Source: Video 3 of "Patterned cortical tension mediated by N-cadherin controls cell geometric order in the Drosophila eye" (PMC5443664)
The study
The authors ask how adhesion molecules (E-cadherin, N-cadherin) and Myosin-II set cell shapes and arrangements in the Drosophila pupal retina, combining genetics, laser cuts, imaging and a mechanical model. Each unit of the retina (ommatidium) has four cone cells enclosed by two primary pigment cells.

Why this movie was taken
The model needs a preferred (target) perimeter for a cell free of forces from its surroundings. To measure it, a laser cut was made in a circle, separating one cell from all its neighbours. The retina is wild type apart from a β-catenin::GFP knock-in, shown in grey, which marks the adherens junctions and so the cell outlines. Single panel. Ablation is at 00:00; the printed clock runs from -00:01 to 03:00, apparently min:s. The caption gives 250 ms per frame, which does not fit exactly with the clock and the number of distinct frames. Scale bar 5 µm according to the caption. The exact pupal age and which cell was isolated are not stated.

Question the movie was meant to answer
What happens, if anything, to a cell's outline and perimeter in the junction plane once it is separated from its neighbours?

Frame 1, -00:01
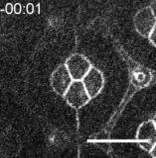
Four cone cells and the two primary pigment cells around them share an adherens-junction belt in which adhesion favours longer contacts while Myosin-II contractility shortens them. Each cell's outline is therefore a compromise with its neighbours, all pulling through the same junctions. The circular cut is about to remove those outside forces and show what perimeter one cell adopts alone: shrinkage would mean it was held stretched, expansion that it was held compressed, and no change that it was already near its preferred length.

One second before ablation the ommatidium is intact. The upper and lower cone cells, probably the polar and equatorial pair, meet along a short central contact that keeps the two lateral cone cells apart. β-catenin is strongest at the straight cone–cone contacts and weaker along the outward-bulging borders with the primary pigment cells. In other work on this retina, cone–cone contacts carry N-cadherin as well as E-cadherin, which could explain the difference, since β-catenin binds both. The bulging suggests that tension differs between these contacts, though shape alone does not measure it. The primary pigment cells meet each other at faint seams above and below the cone cells; beyond them lie narrow lattice cells and a ring-shaped bristle group.

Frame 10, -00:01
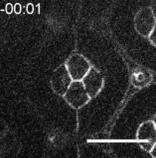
The laser has now broken the junction network around what appears to be the upper cone cell, although the rounded clock still reads -00:01. β-catenin is interrupted along the outer borders of both lateral cone cells and in both lower cone–cone contacts, where it falls almost to the level inside the cells. These sites lie at similar distances from the upper cell, as expected for a circle centred on it. That cell's own belt remains continuous, with short stubs of its neighbours' junctions still attached.

Its vertices, central contact and perimeter, about 6.4 µm, have not measurably changed. Viscous drag could delay the response, or the cell may already be near its preferred length. The gaps alone could be bleaching, but the stubs from the lateral cells' outer borders look straighter than before, tentatively suggesting mechanical release. The upper cell's borders with the primary pigment cells dim by roughly a third. Distant junctions, including the lower primary-cell seam and the bristle group, dim as well, so this need not mean that junctions are losing β-catenin.

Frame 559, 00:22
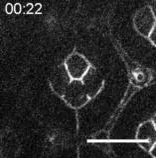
The isolated upper cone cell begins to shorten slowly while the cut junctions around it recoil, suggesting that it had been held slightly stretched. Its perimeter does not fall during the first five seconds, then drops by about 2% by 00:22, so its own adhesion and contractility can nearly sustain the original length. It also moves slightly away from the lower cone cell, as expected once their lateral links are severed: its base and the lower cell's stumps are about 0.2 µm farther apart. Its corners stay angular.

The gaps in the cone–cone contacts widen gradually and the stubs attached to the isolated cell shorten, which favours real severing over bleaching. Shortening probably reflects residual actomyosin contraction, though junction disassembly at the cut ends could contribute. The indented corners where the lateral cells' outer borders met the lower cone cell have smoothed into a continuous arc, evidence that the cone–cone contacts had been pulling inward there. A short stub of the primary-cell seam now stands at the upper cell's top, separated from the seam beyond, consistent with the circle having crossed it.

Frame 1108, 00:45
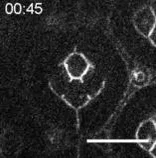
The isolated cone cell shortens most clearly now, as a contractile junction belt does once its neighbours no longer hold its corners out. By about 00:26 its pointed upper end, where the primary-cell seam had attached, has relaxed into a smooth arc. The cell becomes a little shorter and narrower, and its perimeter levels off at about 00:40, roughly 4% below its length within the tissue. The cell was therefore probably held only slightly stretched. It remains a blunt polygon, so the shortening reflects reduced size with only slight rounding.

The cut neighbouring junctions barely move farther, so most elastic recoil is over and slower, viscous relaxation probably dominates. The lower cone cell's outer borders straighten toward the primary-cell seam, perhaps because that seam still pulls on their meeting point.

β-catenin becomes more even around the isolated cell because its former primary-cell borders brighten, from somewhat under half to about two thirds of the signal on the former cone–cone contacts since just after the cut. The belt has shortened too little for concentration alone to explain this. Recovery from laser bleaching or a focus shift could do so, and lattice-cell outlines fade over the same seconds.

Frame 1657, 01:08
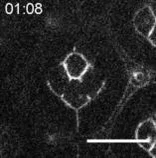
The isolated cone cell has settled near a steady perimeter: over these 23 s its length falls by no more than about half a percent, which is close to the limit of what the outline can resolve. The earlier shrinkage has therefore almost stopped, which supports a preferred perimeter only slightly below the one its neighbours imposed, with contractility and adhesion now close to balance.

The cell remains a blunt polygon, with corners where the cut stubs attach and sides tapering to the short former contact with the lower cone cell. Uneven tension around the belt, or drag from stubs and membranes still attached, could preserve those corners. β-catenin is still weaker along the former primary-cell borders than along the former cone–cone contacts, but the higher level those borders reached by 00:45 has persisted, at about two thirds of the cone–cone signal. The greater evenness is therefore no brief flicker, although the movie does not show whether it is redistribution, recovery from bleaching or focus.

The severed neighbouring junctions barely move, showing neither rapid recoil nor reconnection. The lattice outlines keep fading, so bleaching or focus could explain their dimming.

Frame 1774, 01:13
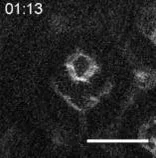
The isolated cone cell is still holding its perimeter. Until 01:12 its blunt polygon, its corner stubs and the gaps to the severed neighbouring junctions stay as they were, so the balance of contractility and adhesion reached earlier persists, with no sign of delayed contraction or reconnection.

The sudden change at 01:13 is probably movement of the whole eye rather than a response of this cell. The isolated cell, the lower cone cell's borders, the bristle group and uncut neighbouring ommatidia all smear and shift the same way within about a second, by roughly 0.4 µm for the isolated cell. A twitch of the living pupa could do this, as could a stage or focus disturbance. The belt's apparent thickening and narrowed interior are therefore motion blur, not β-catenin spreading or constriction, and the perimeter cannot be judged at this moment.

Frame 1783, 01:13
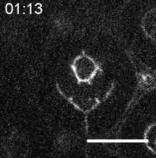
The isolated cone cell comes through the jolt with its junction belt intact and its perimeter apparently unchanged, so its balance of contractility and adhesion was not disturbed. Within the same clock second β-catenin resolves again into a thin, continuous outline roughly 2 µm across. It is the same blunt polygon, with the cut stubs still at its corners and weaker signal along the former primary-cell borders. This supports motion blur as the cause of the thickened belt.

The cell, the lower cone cell's borders and the bristle group all move together by about 0.3 µm, and the gap between the two cone cells does not measurably change. That fits a brief whole-eye movement, by pupal twitch or stage disturbance. It also suggests that the cell, though cut free in the junction plane, is still carried by the tissue, probably through its deeper membranes or overlying matrix. The severed junctions show no reconnection.

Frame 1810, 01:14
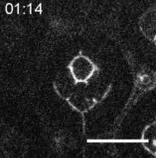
The isolated cone cell holds its shape while the whole eye swings back toward its starting position, so its balance of contractility and adhesion still looks undisturbed. Its belt stays about 2 µm across, with the same blunt polygon and corner stubs, and the distance to the lower cone cell's outer borders is unchanged. The slight changes in its right-hand stub are no larger than the flicker.

The isolated cell, the lower cone cell's borders and the bristle group reach their greatest displacement, about 0.7 µm, and then slide back together by about 0.25 µm within this second. A reversal this soon after the jolt suits a twitch of the pupa followed by elastic return better than steady stage drift, though a jolted stage could also settle back. The shared path again shows that the cell is still carried with the tissue.

The paired outlines of the narrow lattice cells are no brighter than before the jolt, so their earlier fading has not reversed and still cannot be assigned to focus or bleaching.

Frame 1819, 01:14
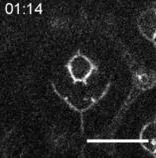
The isolated cone cell shows no response of its own within this clock second, so its preferred perimeter still appears close to the length it settled at. Its belt remains about 2 µm across, with the same blunt polygon, corner stubs and stronger β-catenin along the former cone–cone contacts. Small differences in the lower contact and right-hand stub are within frame-to-frame flicker.

The isolated cell, the lower cone cell's borders and the bristle group move together by a further 0.1 µm or so back toward their original position, as the eye continues to recover from the jolt. The gap to the lower cone cell is preserved, so the isolated cell is neither recoiling nor being pulled back by reconnection. The lower cone cell's right-hand border, briefly stepped, is again a smooth arc; movement during scanning probably caused that step, rather than a break or a local contraction of the junction.

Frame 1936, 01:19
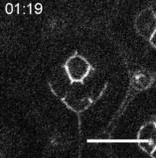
The isolated cone cell keeps close to the perimeter it settled at: over these five seconds its belt stays about 2 µm across and 2 µm tall, with no contraction or expansion beyond flicker. Compared with the seconds before the jolt it is about 1% shorter, a difference too small to separate from a change of focus. The cell therefore came through the disturbance with its balance of contractility and adhesion nearly intact. The corner stubs persist, and β-catenin remains stronger along the former cone–cone contacts than along the former primary-cell borders.

The stumps of the severed contacts still stand on the lower cone cell's borders without visibly retracting further or reaching back across the gap, so there is no sign of junction repair. The isolated cell, these borders and the bristle group slide back together by a further 0.2 µm, ever more slowly, and end within about 0.25 µm of where they were before the jolt. Such a decelerating return suits tissue or a stage settling elastically after a disturbance.

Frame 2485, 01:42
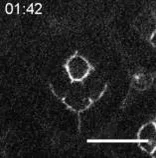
The isolated cone cell is mechanically at rest: over another 23 s its belt remains about 2 µm across and tall, its perimeter changing by less than 1% and lying about 6% below its length within the tissue. About an hour-glass minute after its main shrinkage slowed, this near-plateau makes slow viscous creep toward a much smaller perimeter unlikely and keeps the preferred length only slightly below the one imposed by its neighbours. The lower right corner looks softer now because its stub has dimmed, but that stub comes and goes between frames, so this is not established rounding.

The severed contacts neither retract steadily nor bridge the gap. A faint spot of β-catenin stands beside the right-hand stump in the lower cone cell, perhaps a junction remnant or a vesicle. The earlier whole-eye movement has largely stopped, leaving only small jitter. The lattice-cell outlines, far end of the primary-cell seam and one neighbouring ommatidium's outer border fade together, more likely tilt, focus or bleaching than junction disassembly.

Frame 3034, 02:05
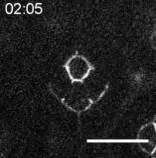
The isolated cone cell is still at mechanical rest two minutes after the cut. Its belt stays about 2 µm across and tall, about 6% below its original perimeter, with neither further contraction nor expansion over this interval. The stub at its lower right corner is visible again and the short former contact with the lower cone cell remains flat, showing that the earlier softer look was not rounding. Persistent corners suggest that line tension is still uneven around the belt, or that remnants of the cut junctions still hold it there.

The belt dims and thickens gradually from about 01:42 to 01:56, most on its former primary-cell borders, then sharpens again within two or three seconds. As it does so, the bristle group, lattice cells, one neighbouring ommatidium, the primary-cell seam and the left border of the lower cone cell all dim abruptly. These opposite changes mark a tilt or focus shift that favours the isolated cell's plane; they are not loss and recovery of β-catenin, nor junction disassembly around it. The lower cone cell's base keeps its shape as the seam dims. The severed contacts neither bridge the gap nor clearly retract.

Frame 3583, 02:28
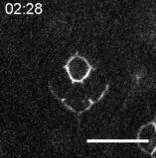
The isolated cone cell remains at mechanical rest nearly two and a half minutes after the cut. Its belt stays about 2 µm across and tall and its perimeter holds at about 6% below the original, extending the plateau and again placing its preferred perimeter close to, probably slightly below, the length imposed by its neighbours. The former contact with the lower cone cell bows out very slightly at the end, but it was still nearly flat seconds earlier, so this is not evidence that the remaining corners are relaxing.

The lower cone cell's outer borders still run to a pointed base at the primary-cell seam, with the same spread as before the seam dimmed. Occasional frames look rounder only because the meeting point is faint. The borders are probably still under tension there. The severed contacts neither retract nor bridge the gap. The faint β-catenin spot beside the right-hand stump persists in place, weaker in some frames than in others, more like a junction remnant or vesicle near the edge of focus than new junction growth.

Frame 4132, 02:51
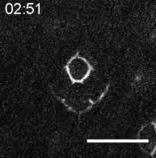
The isolated cone cell is still at mechanical rest almost three minutes after the cut, keeping contractility and adhesion balanced on its own. Its belt remains about 2 µm across and tall. The former contact with the lower cone cell is flat again with both corners distinct, so the slight bow at 02:28 was flicker, not late corner relaxation. The preferred perimeter therefore still appears only slightly below the one imposed by the neighbours.

The stub of the primary-cell seam at the cell's top varies in length and angle between frames, leaning sideways at 02:51, but over several seconds together it is no longer than before. It therefore shows neither extension of β-catenin-bearing membrane toward the seam beyond nor retraction.

The severed contacts do not rejoin. The faint spot beside the right-hand stump weakens slightly. The lower cone cell's left border stays dim and patchy while its right border stays bright, and a neighbouring ommatidium dims slowly. This unevenness favours tilt, focus or bleaching over local junction disassembly.

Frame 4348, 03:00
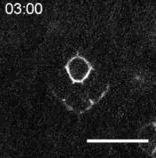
The isolated cone cell ends the movie at mechanical rest: three minutes after the cut its belt is still about 2 µm across and tall, with the same blunt corners. Its perimeter is about 6–7% shorter than it was within the tissue, so its preferred perimeter is probably only a little below the imposed length. Laser damage weakening its actomyosin could also limit shrinkage, and this movie cannot exclude that.

β-catenin remains stronger along the former cone–cone contacts, perhaps because cadherins there still bind membrane left by the neighbours. The cell may therefore be cut from the network's pull without having lost all adhesion.

The stub at the cell's top still tilts one way or the other between frames without growing. The severed contacts still stand apart, with no junction repair. The lower cone cell's borders, the primary-cell seam and a neighbouring ommatidium are dimmer at the end while the isolated cell's belt is not, so focus or tilt, with some bleaching, explains this better than disassembly.

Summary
Cone cells share an adherens-junction belt in which adhesion lengthens contacts and Myosin-II contractility shortens them, so each outline is a compromise with its neighbours. At -00:01 four cone cells sit intact inside two primary pigment cells. Around 00:00 the laser severs the junctions surrounding the upper cone cell, whose own belt survives with short stubs of its neighbours' junctions. The isolated cell keeps its perimeter for about five seconds, then shortens by about 2% by 00:22 and 4% by 00:40, while the cut contacts recoil and it moves about 0.2 µm away from the lower cone cell's stumps. Its upper end rounds, but it remains a blunt polygon about 2 µm across. A further 1–2% is lost between about 01:00 and 01:30, and the perimeter then stays nearly level to 03:00, which suggests that contractility and adhesion balance near that length. At 01:13 a whole-eye jolt, probably a pupal twitch or stage disturbance, carries the cell about 0.7 µm with the tissue, and most of that displacement reverses within seconds. Near 01:57 a focus or tilt shift sharpens the isolated cell while its surroundings dim. No junction rejoins.

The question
Once isolated, the cell nearly keeps its perimeter. It falls from about 6.4 µm to 6.1 µm by 00:40 and to just under 6.0 µm from 01:30 on, a loss of 6–7% by the end, with about 10% of the enclosed area. The corners soften without disappearing. The preferred perimeter is therefore probably slightly below the one imposed by the neighbours, and the cell was at most mildly stretched. The first 4% is a smooth decline over tens of seconds, while the lower cone cell's stumps spread apart, so a change of magnification cannot explain it. The later 1–2% spans the jolt and may partly be focus. The movie answers clearly for outline change, but only partly for the force-free perimeter. It shows one cell, with stubs attached and deeper membranes probably uncut, and laser damage to actomyosin cannot be excluded.

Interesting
First, β-catenin on the isolated cell changes unevenly. The former primary-cell borders rise from somewhat under half to about two thirds of the signal on the former cone–cone contacts by 00:45 and mostly stay there, apart from the defocus before 01:57. They never equal them, and the corners persist. Cadherins along the former cone–cone contacts may still bind neighbour membrane, keeping tension uneven. The rise could be recovery from laser bleaching, focus or real recruitment. The pattern is clear; its cause is a guess. Repeating the cut in N-cadherin mutant cone cells, with membrane and Myosin-II markers and z-stacks, would test it.

Second, the lower cone cell's stumps move apart, from about 2.0 µm just after the cut to 2.15 µm at 01:08 and 2.25 µm by the end, while the isolated cell shrinks. Cone–cone contacts may pull the primary pigment cell border inward. In other work, Myosin-II gives the cone–primary pigment cell border higher tension than the cone–cone contacts (PMC8180261), so the border's own pull could also straighten it. I am moderately confident, since the change is small. Single-contact cuts with recoil measurements, with and without Myosin-II inhibition, would test it.

Third, the cut cell moves with the tissue at 01:13 and returns with it, and no repair appears by 03:00. Deeper membranes or overlying matrix probably hold it. In other work, single pigment-cell junctions cut in this retina did repair (PMC8180261), so a longer recording might show it here. The shared movement is clear; the anchor is not. Z-stacks with a membrane marker, deeper cuts and longer recordings would show what anchors the cell and whether junctions later re-form.

